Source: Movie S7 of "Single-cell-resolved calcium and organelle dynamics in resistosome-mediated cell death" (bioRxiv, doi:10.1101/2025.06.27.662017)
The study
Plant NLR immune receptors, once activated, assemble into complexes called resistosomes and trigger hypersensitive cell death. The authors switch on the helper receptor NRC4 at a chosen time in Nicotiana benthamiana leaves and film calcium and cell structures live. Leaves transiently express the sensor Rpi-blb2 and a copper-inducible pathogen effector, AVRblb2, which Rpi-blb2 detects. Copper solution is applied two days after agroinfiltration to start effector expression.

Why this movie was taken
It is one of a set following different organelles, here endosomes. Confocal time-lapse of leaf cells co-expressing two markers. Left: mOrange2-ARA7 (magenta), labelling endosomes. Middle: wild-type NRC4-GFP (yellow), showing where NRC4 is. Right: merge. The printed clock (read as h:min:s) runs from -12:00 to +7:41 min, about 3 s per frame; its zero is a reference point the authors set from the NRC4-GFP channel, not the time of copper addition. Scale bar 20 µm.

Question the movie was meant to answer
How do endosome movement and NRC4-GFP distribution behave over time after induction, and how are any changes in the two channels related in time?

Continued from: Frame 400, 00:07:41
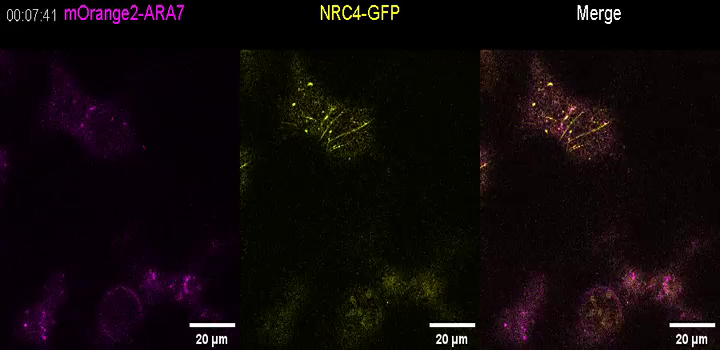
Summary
NRC4 is a helper immune receptor that, once activated, is known to assemble into resistosomes at the plasma membrane and lead to cell death. ARA7 marks late endosomes, whose travel normally depends on actin, myosin and streaming cytoplasm. From -12:00 to about -3:00, endosomes in the upper patch, probably one lobed cell, move in a stop-and-go way, once apparently crossing a lobe at 1.5–2 µm/s near -9:05. NRC4 then stays diffuse, following cytoplasm and a mobile strand across the cell's neck. Most endosomes are parked by -2:37, and all by about -2:05. Over the same minute NRC4 haze brightens by about 15% while ARA7 haze does not, and NRC4 leaves the strand, probably for the plasma membrane. Fixed NRC4 streaks appear from about -1:35 and become spots and straight filaments by 0:16 that last to 7:41 as the surrounding haze thins. Parked endosomes dim from about 6:15, and from 7:31 the cell's ARA7 haze suddenly falls by almost a third. Beyond the stoma and in the lower-left cell, NRC4 stays diffuse and endosomes still move, with reversible pauses.

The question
Partly answered. In the upper cell, endosomes move while NRC4 is diffuse (-12:00, -8:42), are mostly parked by -2:37, and remain so after NRC4 forms filaments and spots (0:16 to 7:41; compare -3:11 with 3:54). Arrest overlaps an even rise of NRC4, precedes the first fixed streaks by about half a minute to a minute, and precedes sharp filaments and spots by about two minutes. That lead is uncertain: individual endosomes park at different times, and early clusters too small to resolve could be missed. Most NRC4 spots lie more than 1 µm from endosomes, though more than chance lie close to one. Cells with diffuse NRC4 keep moving endosomes, so arrest and assembly go together cell by cell. With essentially one responding cell and no uninduced control here, cause is not shown.

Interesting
1. NRC4 forms straight filaments, up to nearly 20 µm, that keep their places for over seven minutes. In a companion movie with a microtubule marker, NRC4 filaments appear partly along paths of microtubules that have just lost the marker, so they may be NRC4 assemblies templated on microtubules. The filaments are clear; their nature is a guess. Remove microtubules with oryzalin before induction, and test an assembly-deficient NRC4.

2. Neighbouring cells differ sharply: one arrests while others keep moving. This suggests a cell-autonomous, threshold-like switch, perhaps set by effector or receptor dose. The contrast is clear, but the explanation is a guess. Tag AVRblb2 and relate its level to NRC4 onset and endosome speed in many cells.

3. In the last ten seconds the arrested cell loses almost a third of its ARA7 haze, while NRC4 haze falls by only about a tenth and other cells do not change. This could be cytosol lost as the vacuole or plasma membrane ruptures, acidification dimming mOrange2, or cytoplasm sinking out of focus. I am sure of the drop, but not the cause. Film longer, with z-stacks, a tonoplast marker and a pH-insensitive ARA7 tag.

